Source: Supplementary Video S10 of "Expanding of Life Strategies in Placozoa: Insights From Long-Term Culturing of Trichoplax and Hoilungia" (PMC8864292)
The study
The authors keep four species of placozoans (small, flat, ciliated marine animals without muscles or neurons) in dishes of artificial seawater for years, on algal mats or rice grains, and record body shape, feeding, movement, reproduction and regeneration under different food and water conditions.

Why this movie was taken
It is one of several examples of body forms seen in long-term culture. It shows one live Trichoplax adhaerens (H1 haplotype) in a single light-microscopy view on a dark background. No fluorescent marker is described; the colours are not reporters. Printed arrows labelled "sphere" point to structures the authors call spheres; the labels may change during the movie. The exact culture conditions of this animal, frame interval, playback speed and scale are not stated.

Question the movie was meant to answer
What do the animal's body and the labelled spheres look like, how are they arranged relative to each other, and does anything about them change over time?

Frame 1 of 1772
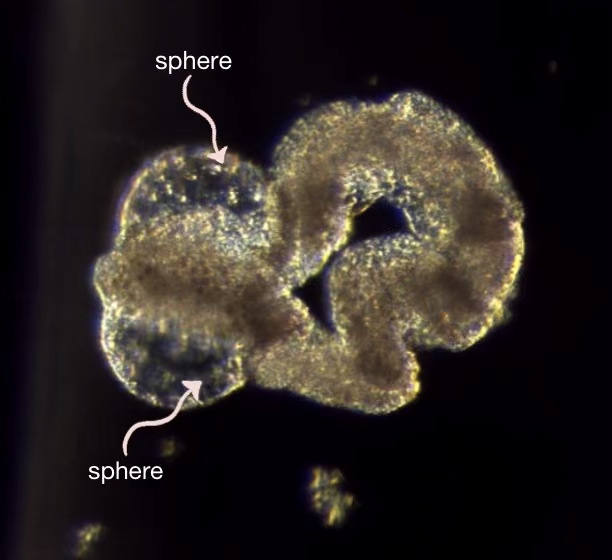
Trichoplax is a thin plate of two epithelia with no muscles, nerves or gut. From other work, its lower epithelium carries the cilia it glides on and gland cells that release enzymes onto algae. The thin upper epithelium faces the water and can contract quickly, and branched fiber cells lie between the two layers. Body shape therefore depends on ciliary traction, adhesion to the substrate and epithelial contraction, and a healthy feeding animal normally lies flat.

This animal is not flat. Its body is bent into a thick, lobed loop around open gaps, and the darker patches are probably where tissue is folded or stacked and passes less light. At one end, two rounded swellings, the labelled spheres, flank a dense granular band of body tissue. Each has a thin, bright outer wall around a darker, clearer interior, which suggests a fluid-filled space under a stretched epithelium, probably the upper one. Bright granules scattered over one sphere could be inclusions in wall cells or material inside; one frame cannot separate these. Both spheres appear continuous with the body.

The movie can test whether the spheres stay attached, deform with the body or change in volume. Their function, whether reproductive, defensive or a response to culture conditions, cannot be judged from this view.

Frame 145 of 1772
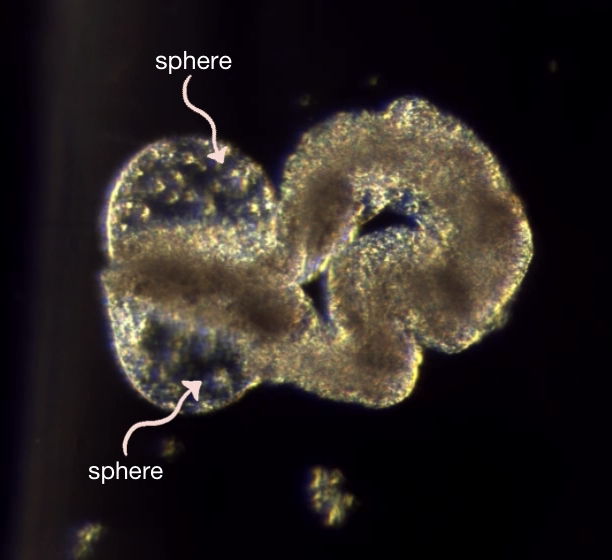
The animal is gradually reshaping its folded body, and both spheres deform with it while staying attached. In the first fifty or so frames the whole animal also rocks back and forth by less than one percent of its length and then settles, while nearby debris stays still. It is therefore probably held only loosely to the bottom; nothing shows what set it rocking.

The upper labelled sphere now shows a larger clear area, with a deeper cleft beside the main loop. The band has become narrower, darker and more tilted, the small bump at its free end has flattened, and the central gap has shrunk to about half its area, so the reshaping involves the whole body. Epithelial contraction, perhaps with ciliary traction, is probably rolling or compressing the band.

The upper sphere's bright granules travel together across its face toward the loop, while its outer wall shifts slightly the other way. Granules that start beside the wall end well inside it, and others take their place at the edge. This favours inclusions held in a wall that is turning, so rotation probably explains much of the larger clear area, although some swelling remains possible. The granules may be the lipid-rich "shiny spheres" known from Trichoplax upper epithelium, much smaller than the labelled spheres.

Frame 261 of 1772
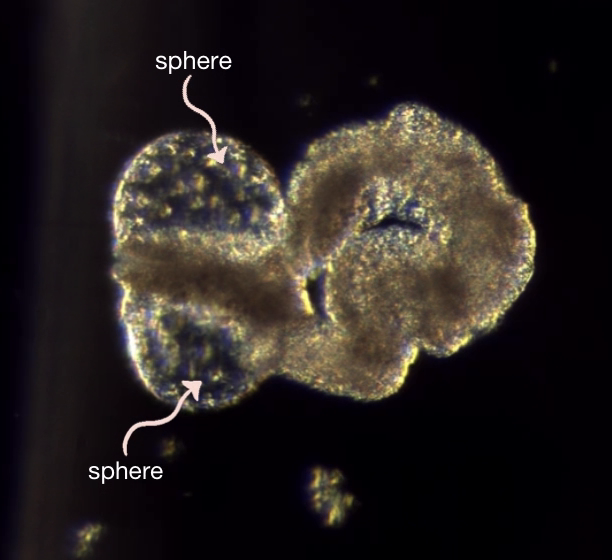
The animal keeps tightening its fold, gradually and without any sudden contraction. The loop's central gap has closed from a triangle to a narrow slit, losing about two thirds of its area, as its borders come together, and the smaller gap beside the band has narrowed too. This fits sustained epithelial shortening, although tissue sliding over the opening would look similar. Fiber cells could help, but whether they change body shape has not been shown in other work (PMC8639732).

The two spheres respond differently. The upper one rounds up slightly, with its clear area reaching further toward the band as the granular strip between them thins. The lower one is drawn inward along its outer side, and late in the interval a notch forms where its wall meets the band's free end, so this wall yields to local pull rather than behaving like a rigid capsule. Fluid shifting between the spheres is possible, but nothing shows that they connect.

The upper sphere's granules again drift as a group, mostly about twice as far as its outer wall moves. They are probably inclusions in a wall that keeps turning toward the loop, which could itself expose more of the clear area. Neither sphere detaches.

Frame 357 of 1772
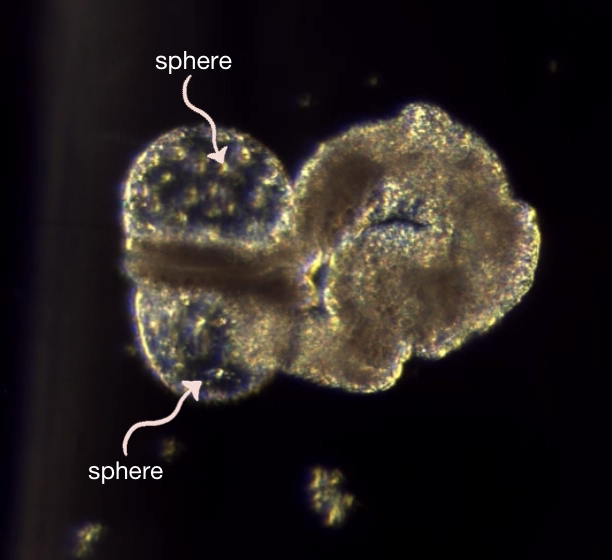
The animal keeps folding inward, and the end with the spheres is drawn slightly toward the loop. The central slit closes almost to a line and the smaller gap shrinks to a small opening, while the cleft beside the upper sphere tightens. The change is gradual, fitting sustained contraction rather than a twitch.

The band between the spheres straightens, narrows and darkens, and a faint lengthwise line appears along it. The band may therefore be a crease, with two tissue sheets pressed together and seen nearly edge-on, rather than one solid slab; a surface ridge could look similar.

Granular tissue now covers more of the lower sphere from its loop side, so its clear area shrinks much more than its outline. That favours tissue turning or sliding across the view over major fluid loss. The upper sphere stays rounded, and its clear area grows a little as the band narrows. This could be further turning or a small gain of fluid; nothing here shows a connection between the spheres. Both remain attached.

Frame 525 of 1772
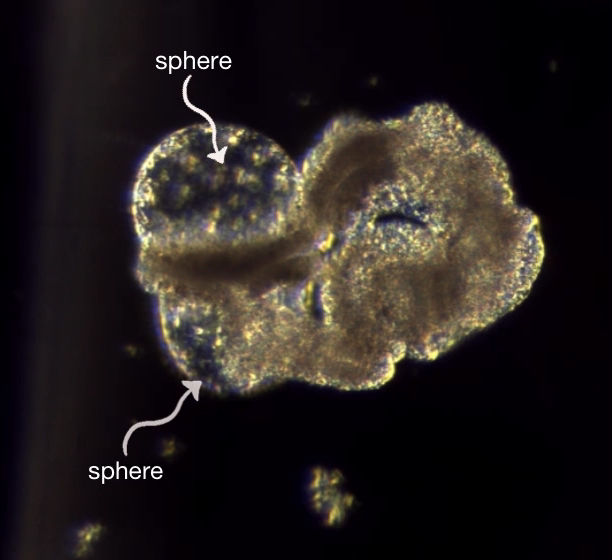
The animal keeps folding, but the pull is now uneven. The lower sphere's outer wall moves inward about twice as far as the upper sphere's, leaving the band's free end jutting out as a step. Granular tissue advances over the lower sphere until only a narrow clear strip remains. The upper sphere keeps nearly the same width and rounded shape, and its clear area grows only slightly, so any fluid it receives from the lower one is too little to show. Turning or rolling of the lower side under the body still explains this best, though some fluid loss cannot be excluded.

At the band's inner end, the small gap pinches shut where it was while another opens just below and lengthens into a slit. The tissue edges are probably sliding past each other rather than sealing. The band's lengthwise line now curves toward the loop's upper arm, where fine parallel lines appear. This strengthens the crease reading: band and arm may be one continuous folded sheet. The central slit stops closing and begins to open again, so tightening there has reversed while the sphere end still moves inward. Both spheres remain attached.

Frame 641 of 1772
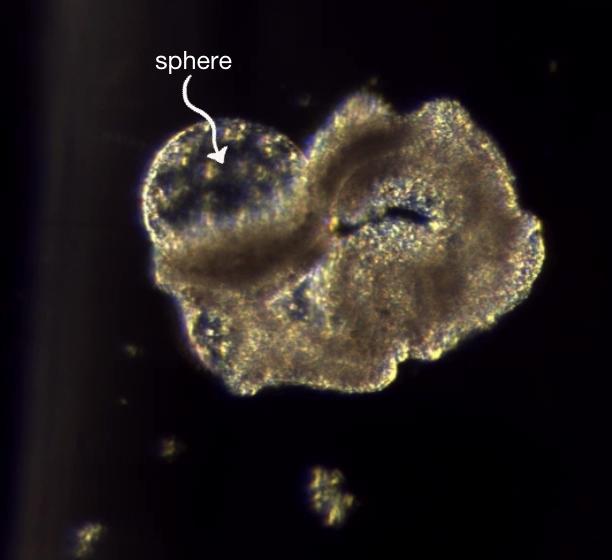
The body keeps rolling inward at the sphere end, and the band now broadens and runs as one dark curve into the loop's upper arm, whose lobe pushes outward. The line along the band fades while curved lines in the arm sharpen, strengthening the view that both belong to one folded sheet, now turned less edge-on.

The lower sphere is reduced to a small clear patch beneath granular tissue, and its outer wall becomes angular and moves further inward. Its label disappears early, but some of its clear area remains. The progressive covering still favours rolling, although the loss of its rounded contour makes partial deflation harder to dismiss. The upper sphere stays taut and round without obvious growth.

The slit below the band's inner end closes, leaving a small clear, granule-bearing area beside it, perhaps thinner tissue or another fluid space. Late in the interval, the central slit lengthens toward the band, so the folds are separating there while pressing together elsewhere. This supports sliding folds over uniform tightening.

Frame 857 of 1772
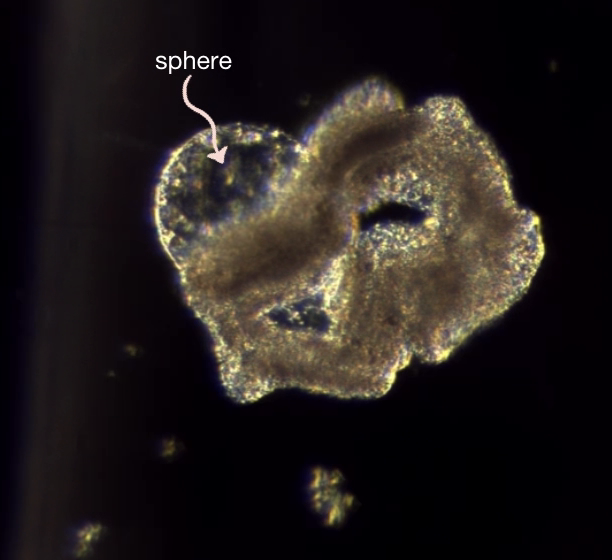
The animal keeps rolling its sphere end inward, and the upper sphere is now being covered too. The dark band broadens, tilts and advances across the sphere's inner side, shrinking its clear area, while the outer wall shifts inward and straightens near the band. The exposed wall still bulges smoothly, so rolling under the fold explains this better than collapse, although modest fluid loss is possible. Bright granules line the inner edge of the wall, as expected if they sit in an epithelium seen edge-on.

The lower sphere's last clear patch disappears by about mid-interval, leaving a nearly straight tissue edge, with no rupture or detachment visible. Meanwhile the clear area below the band's inner end widens into a triangle. Granules across it suggest a thin tissue layer, unlike the empty central gap. It may be displaced fluid from the lower sphere or simply a newly exposed thin region.

The central gap loses its narrow end beside the band but opens wider elsewhere, again favouring sliding folds over uniform contraction.

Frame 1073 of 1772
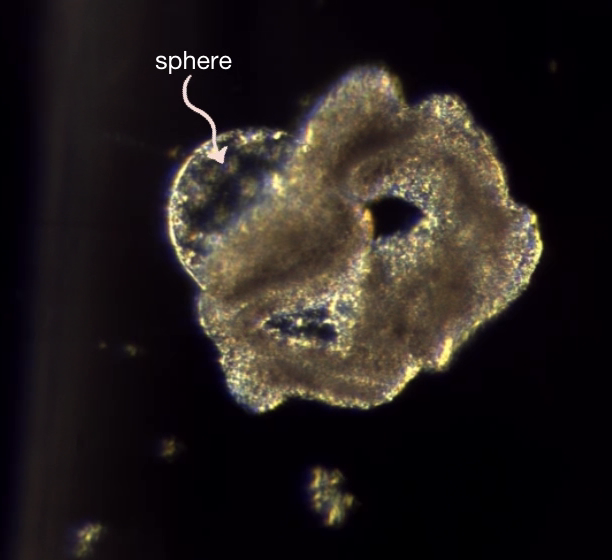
The animal keeps rolling its sphere end inward while the fold opens elsewhere, so the whole body is not simply contracting. Granular tissue spreads gradually across the upper sphere, reducing its clear area to a narrower oblique patch. The sphere's outer wall holds its place at first, then shifts inward late in the interval, staying smooth and convex. This still favours rolling over collapse, though slow fluid loss remains possible.

The sphere's thin wall now runs without a break around the band's free end, to a sharp notch against the lower tissue. The sphere therefore probably continues beneath the band, as one blister-like bulge partly hidden by the fold.

The central gap rounds from a slit into a wide opening, and the upper arm's lobe pushes further out, so tissue is being redistributed around the loop. The clear triangle below the band lengthens, grows by about a third and becomes darker and clearer while the sphere is being covered. Fluid moving there from the sphere would look like this, but so would stretching that thins or exposes the tissue, and no channel is visible. No sphere detaches.

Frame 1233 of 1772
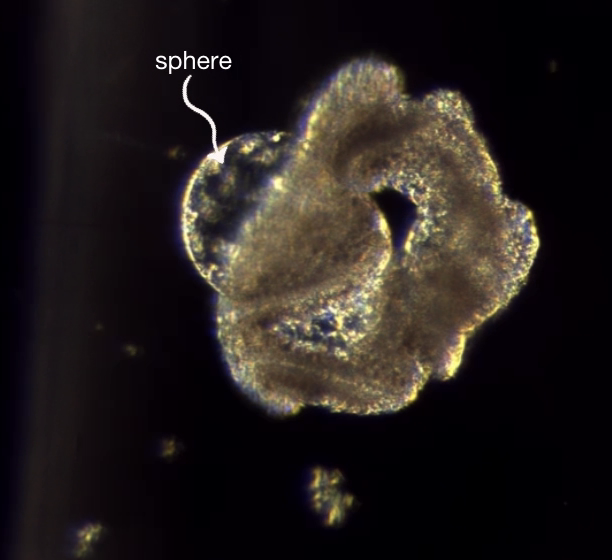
The sphere end now moves toward the loop almost as a block, while the far side of the body barely shifts, so the tissue between them is probably being compressed or overlapped. The band broadens into a rounded lobe that pushes steadily into the central gap. The gap narrows on that side but extends into a point along the lobe's edge, as expected if two folds slide past each other.

The upper sphere's clear area narrows again along its upper side, mainly because its outer wall moves inward while that part of the covering tissue edge stays nearly still. The sphere is probably being drawn beneath the fold. Its smooth, convex wall argues against collapse, but slow fluid loss would also bring the wall inward.

The clear triangle breaks up late in the interval as bright granules crowd across it. A thin epithelial region is probably being gathered, so its granules come closer together. That could also hide a fluid pocket beneath it, so the loss of the clear area does not show whether fluid was ever there. The sphere remains attached, with no rupture visible.

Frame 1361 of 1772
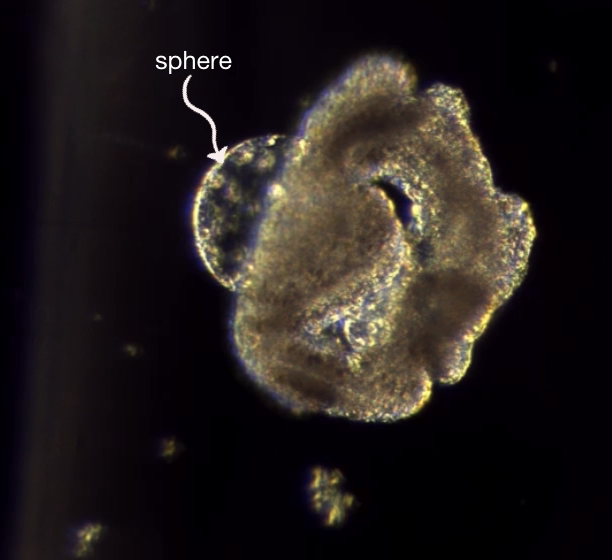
The animal keeps drawing its sphere end into the loop. The rounded lobe pushes further into the central gap, squeezing it from a broad opening to a thin curved slit, and the gap's lower tip is covered except for a faint dark spot. Across the loop, tissue darkens and the clefts between marginal lobes deepen, as expected if the sheet is stacking and buckling while its edge is gathered.

The sphere's outer wall still shifts inward, but the lower part of the covering edge now draws back faster than the wall. More of the sphere's lower half is therefore exposed, while its upper side narrows slightly. The covering has begun to reverse, and its edge is turning more upright. The wall stays smooth and convex, with no sign of collapse or detachment.

Within the shrinking clear triangle, a curved bright line appears by mid-interval and sharpens into part of a small rounded outline. It could be a fold edge in the gathered thin epithelium, or the wall of a small vesicle or hidden sphere.

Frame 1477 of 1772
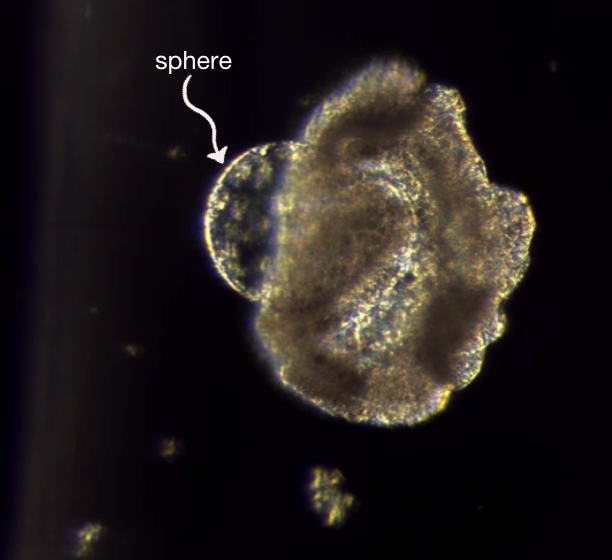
The animal closes its loop: the rounded lobe meets the opposite arm, and the central gap thins to a hairline, then disappears late in the interval. Bright granules now line the seam, probably because two epithelial surfaces are pressed together or overlapping. This gap had narrowed almost shut and reopened before, so closure is not evidence of fusion. A small dark speck appears among the granules at the lobe's edge before the gap has closed and apart from it, perhaps a crease or hollow in the thin tissue there.

The sphere end still moves inward, but the sphere goes on being uncovered. The lower part of the covering edge and the neighbouring flank retreat faster than the sphere's wall, exposing a little more of its lower side. The wall stays smooth and convex, which again argues against deflation.

In the former clear triangle, the rounded outline fades to a short bright line as granules crowd around it. That favours a crease in gathered epithelium over a vesicle, though a vesicle could have turned out of view. The lower marginal cleft becomes shallower as tissue pushes across it, so the earlier buckling there is reversible.

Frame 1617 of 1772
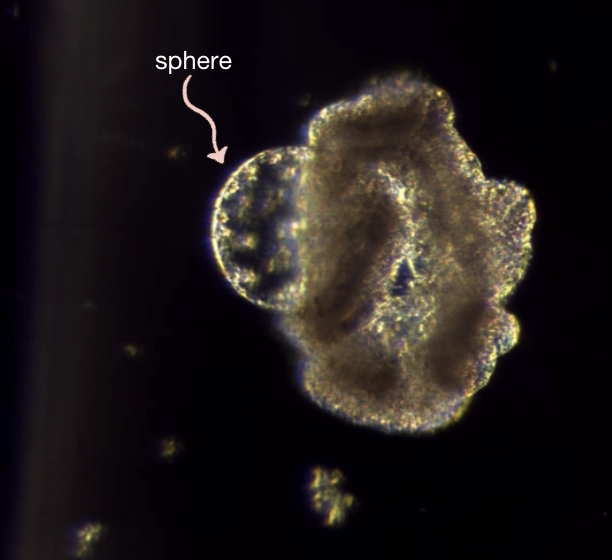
The animal uncovers its sphere faster: the body flank draws back toward the loop much faster than the sphere's outer wall, which shifts only slightly. More of the sphere's lower contour emerges, rounded and intact. This is good evidence that it continued beneath the fold and that much of its earlier shrinkage was covering rather than fluid loss. Its outer wall does not bulge outward and keeps about the same curvature, so refilling is not needed to explain the larger clear area.

The retreating flank compresses into a narrower body, and the lobe beside the seam becomes a darker, steeper ridge, probably from tighter folding. The dark speck in the granular tissue at the lobe's edge grows steadily into a triangle edged by bright granules. Because it arose apart from the closed central gap, it does not show the seam reopening. It is less dark than the loop's open gaps were at their widest and resembles the earlier clear triangle, so a pocket under thin epithelium is at least as likely as a true hole. On the far margin, a small lobe rounds out and its cleft deepens again, so buckling comes and goes as tension shifts.

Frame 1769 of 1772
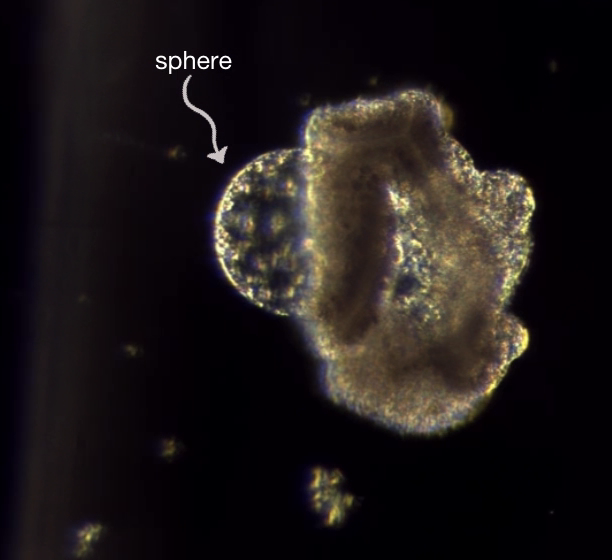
The animal shortens and tightens around its central seam while the sphere keeps its form. The upper end sinks and squares off, the lower flank draws inward, and the dark ridge beside the sphere turns upright, probably as gradual contraction tilts its fold. Below the seam, two dark patches gradually join into one band and the pale stripe between them disappears, so tissue there is probably stacking across the loop.

The dark triangle beside the ridge widens at first, then loses its sharp outline and becomes a dim patch as granular tissue gathers around it. It may be a hollow under thin epithelium, or a gap being covered.

The sphere's outer wall shifts only slightly inward, and a little more of its lower contour emerges. Its granules travel along the body edge much further than the wall moves, and spread more evenly across its face, so the wall is turning in place while its outline stays nearly fixed. The movie ends with this sphere attached and rounded, without visible rupture or release. The fate of the hidden lower sphere and the function of both remain unresolved.

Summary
This Trichoplax is a two-layered epithelial animal without muscles or neurons. It probably reshapes itself through gradual epithelial contraction, possibly aided by ciliary traction; a role for fiber cells is unproven. At frame 1 its body forms a lobed loop around open gaps, with two thin-walled, clear-centred spheres on either side of a granular tissue band. It rocks briefly and settles. By frame 357 the band has become a narrow dark crease, the loop's gaps are nearly closed, and more of the upper sphere shows, partly because its wall turns. From about 357 to 857 the sphere end rolls inward and the lower sphere disappears from view. The central gap starts reopening after 357 and is wide by 1073, so the whole body is not simply tightening. Granular tissue covers much of the upper sphere by 1233, and a lobe closes the gap between 1233 and 1477. From about 1233 the sphere's lower half starts to be uncovered, and after 1477 the flank retreats quickly, leaving a rounded, intact contour by 1769. The animal's outline loses about a quarter of its area overall, and it ends compact and folded with this sphere still attached.

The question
The movie answers this partly. The spheres look like smooth, thin-walled bulges with clear, probably fluid-filled interiors and bright granules, continuous with the folded body. They lie on either side of the band (frames 1 and 357), but may be parts of one larger bulge beneath it. Their arrangement clearly changes: the lower sphere is hidden by 857, while the upper is most covered near 1233 and partly uncovered by 1769. No rupture or detachment is visible. For the upper sphere, re-exposure favours covering over lasting deflation. The lower sphere's fate, true volumes, wall layers, contents and function remain unresolved, as does real speed. Other work describes such hollow spheres as upper-epithelium structures of ageing cultures and interprets them as encapsulation (PMC11747439); this movie does not test that.

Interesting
First, the upper sphere stays convex while neighbouring tissue folds and buckles (857 to 1769), with about the same curvature after 1361. Its wall may be held taut by internal fluid pressure. I am moderately sure of the tautness, but pressure is a guess. Volume imaging, followed by puncture or an osmotic shift, would test it.

Second, granules drift as a group and travel further than the sphere's outline, inward from its edge before 262 and along the body edge after 1477. The wall probably turns, carrying inclusions with it. They may be lipid-rich shiny spheres, since cells with large lipophilic inclusions are thought to lie beside the wall of such spheres (PMC11747439). I am fairly sure many sit in the wall, but unsure of their identity. Lipid staining with confocal imaging and electron microscopy would show their location and type.

Third, the central gap narrows, reopens and closes again, so pressed surfaces need not fuse. The dark triangle seen by 1617 arose beside the closed seam rather than from it, and may be a hollow under thin epithelium. I have low to moderate confidence. Membrane labelling, optical sections and a dye in the surrounding water would separate these.

